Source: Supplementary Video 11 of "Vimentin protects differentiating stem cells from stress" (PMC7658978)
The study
The authors ask what the intermediate filament protein vimentin does in mouse embryonic stem cells (R1 line) as they differentiate, and under protein-folding stress. They compare normal and vimentin-knockout cells and film live cells expressing fluorescent vimentin markers and aggregation-prone proteins.

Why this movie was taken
It follows vimentin and a model aggregation-prone protein together at high time resolution in living cells. Cells were infected with lentivirus to express an anti-vimentin chromobody fused to GFP (green, labels vimentin; the main text instead says GFP-tagged vimentin) and Synphilin fused to RFP (red, a protein prone to misfold and aggregate). The text places this imaging in differentiating cells before mitosis; the movie legend does not state cell line, genotype or any stress treatment. Single panel, two colours merged, 47 frames of 512 by 512 pixels. Frames were acquired continuously; the interval and the scale are not given, and no clock or scale bar is visible. There is no nuclear marker listed.

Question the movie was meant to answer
How do the red Synphilin signal and the green vimentin signal behave relative to each other over time?

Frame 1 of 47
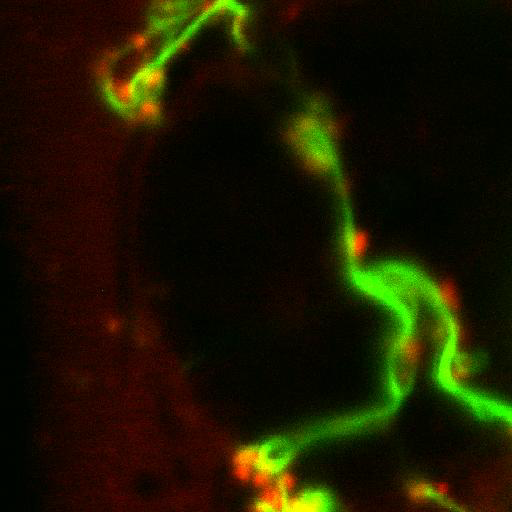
Vimentin in these cells is gathered into thick, curving cables, and most of the bright Synphilin foci lie against them, so misfolding-prone protein and intermediate filaments already share the same places. Vimentin normally assembles into flexible, non-polar filaments that crosslink, resist strain and hold organelles in position; in other cells it also forms cages around aggresomes, where misfolded protein collects after transport along microtubules. Synphilin-RFP serves here as a model aggregating client, and the movie tests whether its foci stay with vimentin, move along it or come and go independently.

One cable borders a large dark oval, probably a nucleus since both markers are excluded, then splits into two wavy strands. Their slack bends suggest cables that are not pulled taut. Discrete Synphilin foci sit on the flanks of these strands, while larger clusters gather where vimentin loops and tangles, with strong overlap at one such mass. A dim, diffuse Synphilin pool fills the cytoplasm on the other side of the oval, where little vimentin is seen and only a few faint foci occur, so aggregation is partial. A single optical view cannot separate binding from crowding into the same narrow cytoplasm; shared movement would argue for physical coupling. Overexpression and chromobody binding may also promote aggregation or bundling.

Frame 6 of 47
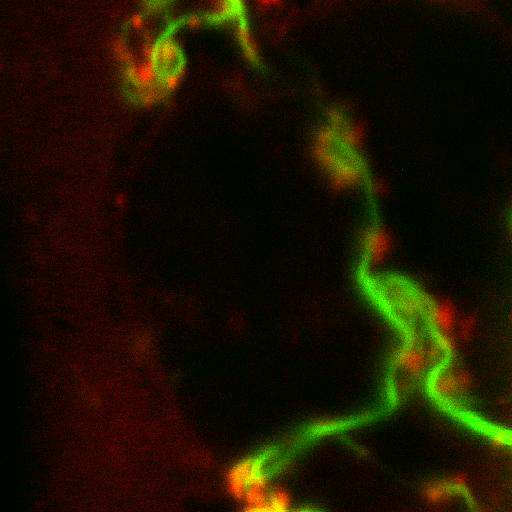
Vimentin cables are being bent and shifted while their Synphilin foci stay with them, which favours physical coupling over chance overlap. The outer strand below the fork folds into a sharp kink, partly straightens, then settles into an S-bend. Near the upper tangle, a straight cable bows into an arch beside a vimentin ring. Neighbouring segments move by different amounts and in different directions, so drift of the whole cell cannot explain it all. Motors pulling on microtubules or actomyosin flow probably push these slack cables until they buckle.

The foci at the neck, on the outer shoulder and between the strands keep their order along the cable. The neck focus shifts from flank to flank but never leaves, suggesting a loose tether or local confinement rather than a rigid bond. None clearly travels along vimentin. Faint foci in the vimentin-poor cytoplasm change place or leave focus between frames and cannot be followed, a hint that they are less restrained.

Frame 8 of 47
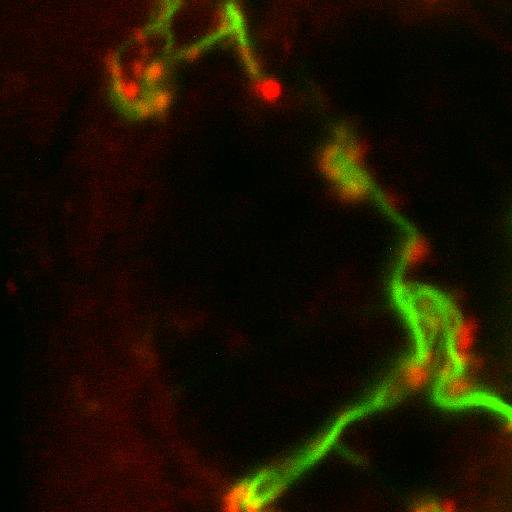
The vimentin network keeps deforming under local forces and carries its attached Synphilin with it. The neck and fork swing away from the dark oval while the masses at either end move much less, so the cable between them is being displaced rather than the whole cell drifting. The neck and shoulder foci follow and stay on the same flank, as tethered or tightly confined cargo would. Below the fork, the inner strand loses its kink and straightens, while the outer strand bends into a tight hook with a focus cradled inside. The arched cable near the upper tangle is straight again, so that buckling was reversible.

A second, freer Synphilin population now shows itself. A bright focus appears beside the upper tangle and is gone by the next frame, when a large round one sits at the tip of a vimentin strand. This could be one aggregate moving or two passing through focus; growth in place seems unlikely so quickly. Whether the tip captures it remains open.

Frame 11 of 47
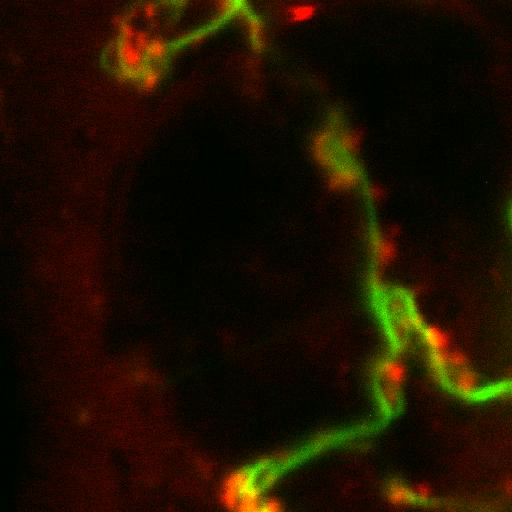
The vimentin cables swing back and unfold, mostly in the last step of this interval, and their Synphilin goes with them. The neck straightens and returns toward the dark oval with its foci on the same flank. The hook in the outer strand opens into a shallow bend, and its shoulder, middle and cradled foci spread along it in the same order. Keeping their order through such a change of shape strengthens the case for tethering or entanglement over chance crowding. Reversal of the bend again suggests a flexible cable pushed or pulled by outside forces, probably motors or actomyosin.

Below the fork, the inner cable shows two thinner strands surrounding a bright and a dimmer focus, so aggregates can sit inside a splayed bundle as well as on its surface.

The large round Synphilin body stays at the vimentin tip for one more frame, then disappears. A bright, elongated body later lies clear of the strand; if it is the same one, contact with the tip was brief and capture failed, but a different aggregate entering focus is possible.

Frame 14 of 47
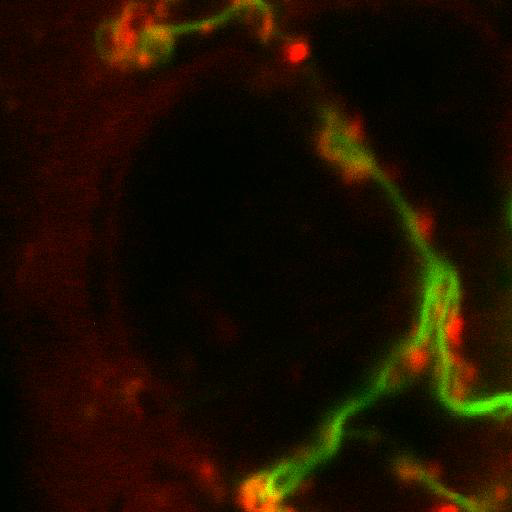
The vimentin network is deformed again as the fork swings away from the dark oval, and the Synphilin on it keeps its place. As the fork moves out, the inner cable below it loses its sharp corner and runs straight, as if slack were taken up, then kinks lower down. The kink lies where a faint side strand, already visible by frame 6, runs off toward a separate filament piece, so a sideways tether may be pulling there. The outer strand first refolds into its hook, then opens into a steep bend, so this segment is repeatedly buckled and released. Its foci keep their order throughout, and the neck focus stays on its flank.

At the fork, the open loop narrows until its strands lie nearly parallel, with dim Synphilin still between them: folding can enclose aggregates without new filament assembly. Vimentin in the upper tangle now gives about half its starting signal while Synphilin there is undimmed; bleaching is likely, so this is not evidence that filaments are being lost.

The free Synphilin body vanishes, reappears and then lies round beside a faint vimentin strand linking the upper tip to the neck mass. If it is the same body, it has come back to vimentin, so the failed capture suggested earlier is unsettled.

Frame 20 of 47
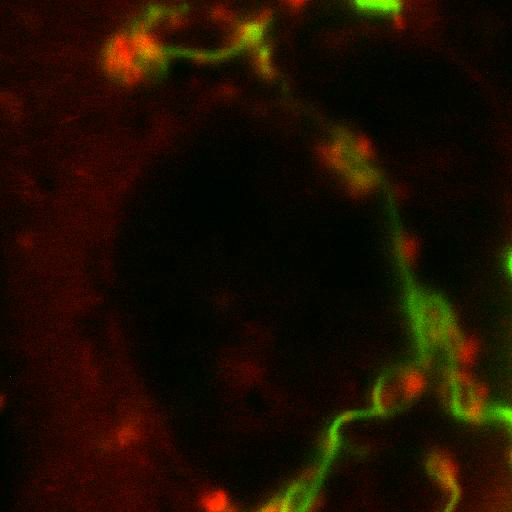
The Synphilin enclosed by vimentin stays enclosed even as its surroundings are reshaped. Much of the network shifts together this time, so changes of shape say more than displacement. The inner cable straightens by frame 16, then bends from about frame 18 into a stepped kink, while the splayed strands above it bow apart into a ring. The bright focus remains at one side of that ring with dimmer Synphilin inside. Local compression or sideways pulling probably separated loosely bundled filaments that were already there. Foci on the outer strand keep their order, and the neck focus holds its flank as the cable above it buckles briefly and straightens.

The setting is clearer too. A second large Synphilin-poor compartment, now with a distinct rim, lies across the cable from the oval, so vimentin runs in the strip of cytoplasm between them. In frames 19 and 20 a dim patch with small dark holes, probably vesicles or droplets, lies within the oval's outline. It is probably cytoplasm passing above or below, which makes a single nucleus only one possibility.

The free body touches the faint upper strand for two frames, then moves away, elongated, and vanishes near the edge. That supports transient contact rather than capture; diffusion, flow or motor transport could each have carried it off.

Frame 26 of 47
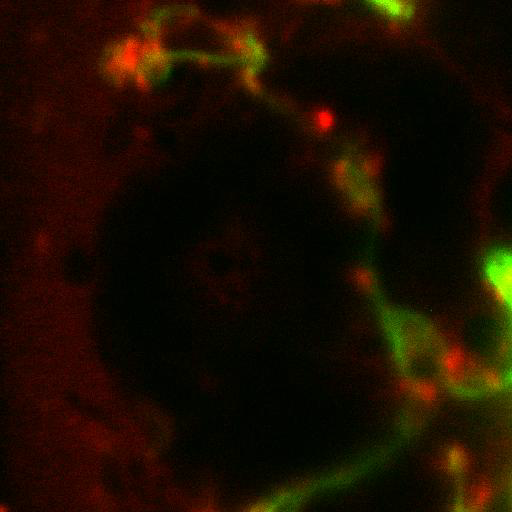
The vimentin cables swing through another large rearrangement, and the attached Synphilin rides along. Between frames 21 and 24 the inner cable loses its stepped kink and becomes a smooth sweep, while the ring around its bright focus collapses into a narrow sleeve in line with the cable. The outer strand first runs steeply away from the fork, then sags into a shallow curve that leads sideways and finally up toward a bright vimentin mass, so the direction of pull on it probably changed. Its foci keep their order, while the fork loop opens again.

The neck focus crosses to the dark oval's side of the cable at about the same distance from the fork. That weakens the fixed-flank reading and favours a loose tether, or a cable that twists.

The dim patch with a small dark vesicle-like hole drifts across the face of the oval, so cytoplasm overlying it is itself in motion. The oval's edge away from the cable has also moved outward, through swelling, displacement or a change of focus. Cytoplasmic flow and a shifting compartment are therefore further candidates for what pushes the cables.

A bright free body appears far from the strand in frame 23, then one sits beside the faint upper strand through frame 26. If it is the same body, contact recurs; lasting capture is unproven.

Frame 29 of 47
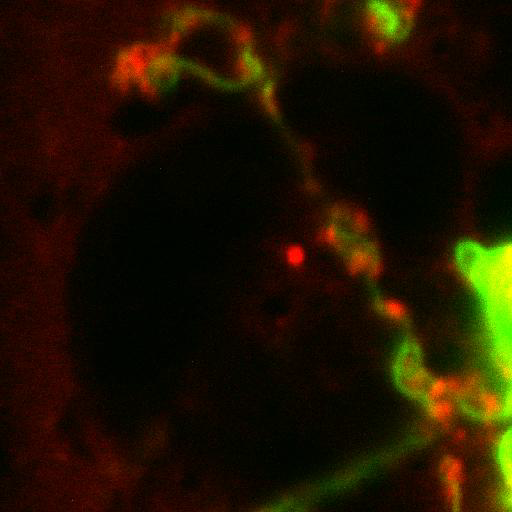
The vimentin network is being compressed along its length near the fork and drawn out above it, while its Synphilin cargo holds on. The neck mass moves toward the fork, so the faint strand linking it to the upper tip lengthens into a thin continuous line. Below the mass, the cable buckles sharply in frame 28 right at the neck focus, then partly straightens with that focus on its far flank, again favouring a loose tether or twisting cable. The fork loop closes into a small coil around dim Synphilin, and the outer strand's foci crowd together.

A very bright vimentin mass beside it spreads into view too quickly for assembly; its edge had shown at the field margin since frame 9, so it probably moves in or comes into focus. It carries Synphilin patches itself, so it may be a compact aggregate-holding mass of the kind called a vimentin cage, but no centrosome or nuclear marker confirms this.

The bright free body, beside the strand in frame 27, lies on its other side in frame 28, within the dark oval's outline, and stays there. If it is the same body, release is fast. It may pass above or below the oval. Several rounded Synphilin-poor compartments, large and small, now surround the strand, so vacuoles or lipid droplets compete with a nucleus as its identity.

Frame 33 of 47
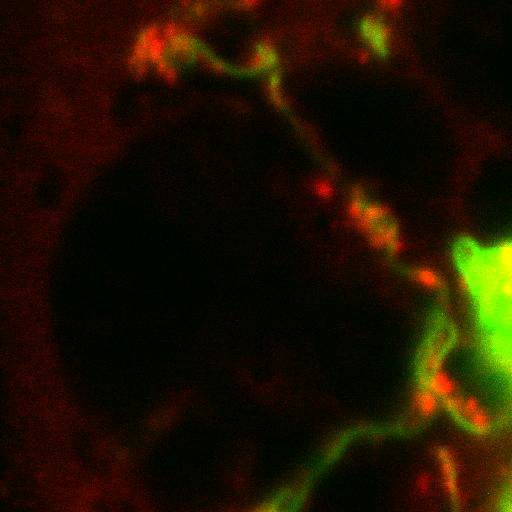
The coiled vimentin at the fork is being stretched into a sleeve with its dim Synphilin still inside, the reverse of the compression seen last time. It lengthens and broadens through frame 32, then narrows into a bent pair of near-parallel strands. The cable bows away from the dark oval with its neck focus on the outer flank, while the inner cable below kinks. In the last step the outer strand swings steeply away from the fork with its foci still in line, probably because the pull on it changed direction.

The free Synphilin body can now be followed more convincingly. Over three steps it crosses the oval's outline toward the thin strand, then slows beside it and dims. The neighbouring neck mass ends those three steps close to where it began, so drift alone cannot explain this. Capture, confinement or motor-driven delivery could explain the slowing; but in the last step the neck mass moves on without it, which argues against firm attachment.

The oval now covers about one and a half times its starting area. A compartment that swells or flattens would push the cable outward, but a focal plane moving toward its widest level would look the same.

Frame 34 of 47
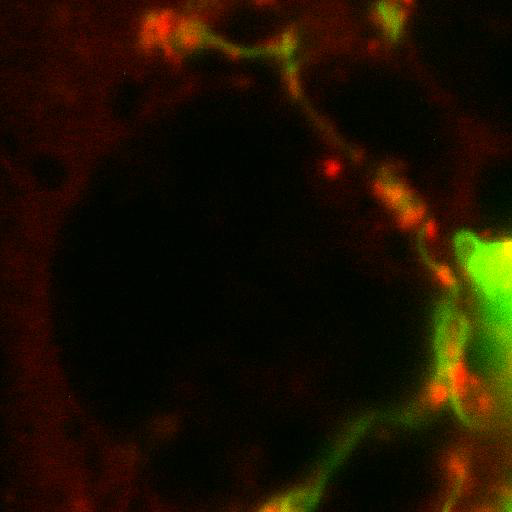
The vimentin cable is being pulled or pushed straighter and outward, and most of its Synphilin moves with it. The neck mass shifts farther than the neck focus, so the kinked cable between them is drawn into a longer, smooth arc, exposing a small focus on its flank that had sat against the mass. The fork sleeve also loses its bend but keeps dim Synphilin between its strands. The very bright vimentin mass beside it moves far less, so this is not simply whole-cell drift. The dark oval's edge on this side follows the cable while its opposite edge stays put, so the cable is not parting from the oval. Either the oval bulges against the cable or motors and cytoplasmic flow move both.

The outer strand is less clear-cut. It swings steeper while its now dimmer foci lie off to one side of the visible vimentin. That could mean a loose tether, slippage or filaments out of focus.

The free Synphilin body travels in the same direction as the neighbouring neck mass along the strand but lags sideways, so their gap widens. This partial co-movement fits shared flow or weak confinement better than firm capture.

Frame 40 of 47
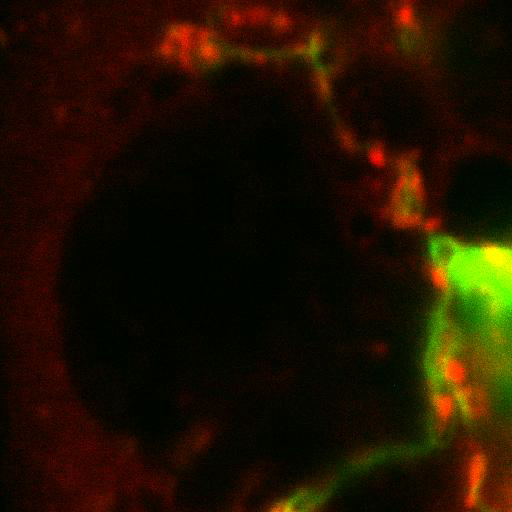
The vimentin tract now appears to hold the once-free Synphilin body, so my preference for weak confinement last time needs revising. The body reaches the line of the thin strand by frame 37, and over frames 38 to 40 it stays beside the neck mass at a roughly constant gap. Three frames of shared movement favour binding or entanglement, though common flow remains possible.

The cable and very bright vimentin mass come together by frame 35 and stay apposed, with the neck focus between them. The cable brings that focus most of the way, since the mass itself shifts little: aggregates can reach a larger Synphilin-bearing vimentin mass by riding a displaced cable, without visibly sliding along it. The filaments may be linking there, or simply overlapping in depth. Below, the fork sleeve shortens and the outer strand curls into a hook in frame 37, its foci arranged along the bend; this weakens the slippage I considered earlier. The sleeve then lengthens again as the inner cable turns a sharp corner, another reversible deformation.

In the neck mass, Synphilin still sits mostly around a vimentin-containing centre, as it has since frame 1, so this is not a simple vimentin cage around an aggregate.

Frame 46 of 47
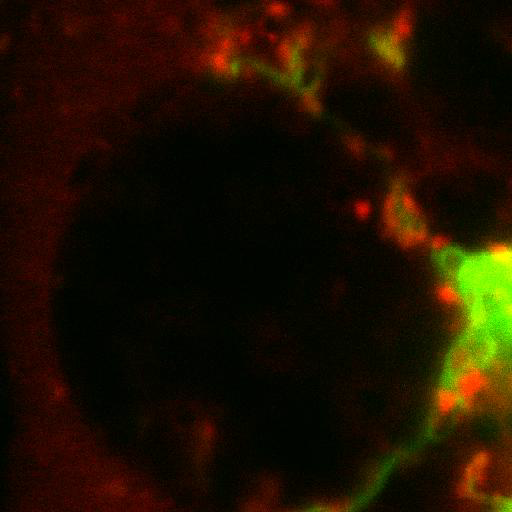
The vimentin network is gathering around the fork, and its held Synphilin is drawn together with it. By frame 42 the cable bends in toward the very bright vimentin mass, and the sleeve shortens and opens into a loop that still holds dim Synphilin. From frame 43 vimentin bridges loop and mass, through crosslinking or overlap in depth. The two bright foci below come side by side without clearly fusing. The inner cable straightens, kinks again in frame 43, then smooths, so existing filaments are probably being folded and pulled.

My capture reading was premature: the free Synphilin body leaves the thin strand from frame 42, swings around the neck mass, touches it in frame 44, then sits apart within the oval's outline. A long tether or repeated weak contact could explain this. Another bright body comes and goes below the fork without lasting attachment.

In the last step the upper tangle folds inward with its Synphilin. Thus most foci follow vimentin, while a few remain mobile; whether vimentin binds or merely entangles them is unresolved.

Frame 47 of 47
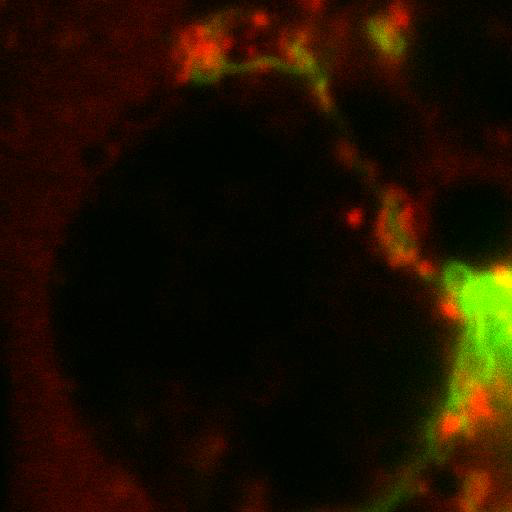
The vimentin network unfolds again at its upper end, so the inward folding in my last note was reversible rather than lasting collapse. The upper tangle moves outward with its Synphilin cluster, and the cable behind it is drawn into a long, shallow arch. Near the fork, the bright vimentin mass, its small ring, the neck focus and the two lower foci all shift the same way, partly a regional displacement. The cargo keeps its order, but the gap widens between the ring and the small focus below the neck mass; that focus stays with the neck mass, so the weaker link is probably on the ring side. The loop around dim Synphilin becomes less distinct, through flattening or focus change.

The free body moves roughly with the neck mass without touching it, which fits shared flow or a loose tether.

Overall, most Synphilin foci travel with flexible, repeatedly deformed vimentin, while some contacts are transient. This supports physical association or entanglement; it does not show that vimentin causes aggregation or clears it.

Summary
Vimentin forms flexible cables that hold most of the Synphilin foci, so when forces deform the network, the aggregates move with it. In frame 1, foci already lie along a forked cable beside a dark oval and in tangles at its ends. Through frame 20 the cables hook, kink and straighten repeatedly, and foci keep their order as the outer strand unfolds (frame 11). Between frames 21 and 26 the outer strand changes direction, and the neck focus changes flank without leaving the cable. From frames 27 to 34 the neck mass first moves toward the fork, then the cable is drawn into an arc. By frame 35 it meets a very bright, Synphilin-bearing vimentin mass that had moved or come into focus, and the network gathers there through frame 47. Meanwhile the dark oval nearly doubles in apparent area. A few Synphilin bodies are freer: one stays near the thin upper strand in frames 37–41, then separates. Motors or actomyosin, both known to move vimentin in other cells [PMC12989643], flow, or pressure from the oval could supply the forces; none is labelled.

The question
The movie answers this partly. Most Synphilin foci stay beside, around or within vimentin and move with it through bending and folding. Where both signals are present, local frame-to-frame displacements of Synphilin and vimentin correlate at about 0.7–0.8, against 0.2–0.3 for patches far apart in the same frame, so the match is local and not just drift of the whole field. Frames 21–26 add that attachment may be loose, because the neck focus switches flank. Some foci also end beside a larger vimentin mass that already contains Synphilin, brought there by the cable and not by visible sliding along it. That fits recruitment to a vimentin cage, but whether the mass is one is unproven. Association is not universal: bright bodies come and go in frames 7–29, and one shares vimentin's movement in frames 38–41 before separating in frames 42–47. Binding, entanglement and shared flow cannot be separated in one optical plane. Without a knockout comparison imaged this way, the movie cannot show that vimentin causes, stabilises or clears aggregates.

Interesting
1. Synphilin surrounds a vimentin-containing centre in the neck mass from frame 1 to frame 47, the reverse of the cage that vimentin forms around Synphilin aggresomes in HEK293 cells [PMC3527391] and around compact Synphilin bodies beside the nucleus in this study's slower Video 3. Aggregates may coat a filament knot or surround an unlabelled organelle. Confidence in the arrangement is moderate, in its meaning low. Super-resolution z-stacks with organelle and aggresome markers would test it.

2. Vimentin signal in the upper tangle falls to about a third by frame 40 while Synphilin there holds steady, yet the mass that enters later is very bright. Bleaching inside the scanned field, with less-exposed material arriving from outside, would explain both; loss of focus or filament remodelling could contribute. Confidence is moderate. Wider-field imaging at lower exposure would show where the mass comes from and whether it is the juxtanuclear cage.

3. The dark oval is one of several rounded Synphilin-poor compartments, large and small, and the vimentin cable runs in the cytoplasm between them. They could be vacuoles or lipid droplets, which vimentin cages in adipocytes [PMC3938729], or one could be a nucleus. Swelling could push the cables, but a focal plane moving toward the widest level would look alike. Confidence that there are several is high, in their identity and growth low. DNA, lipid and membrane dyes with volumetric imaging would decide.

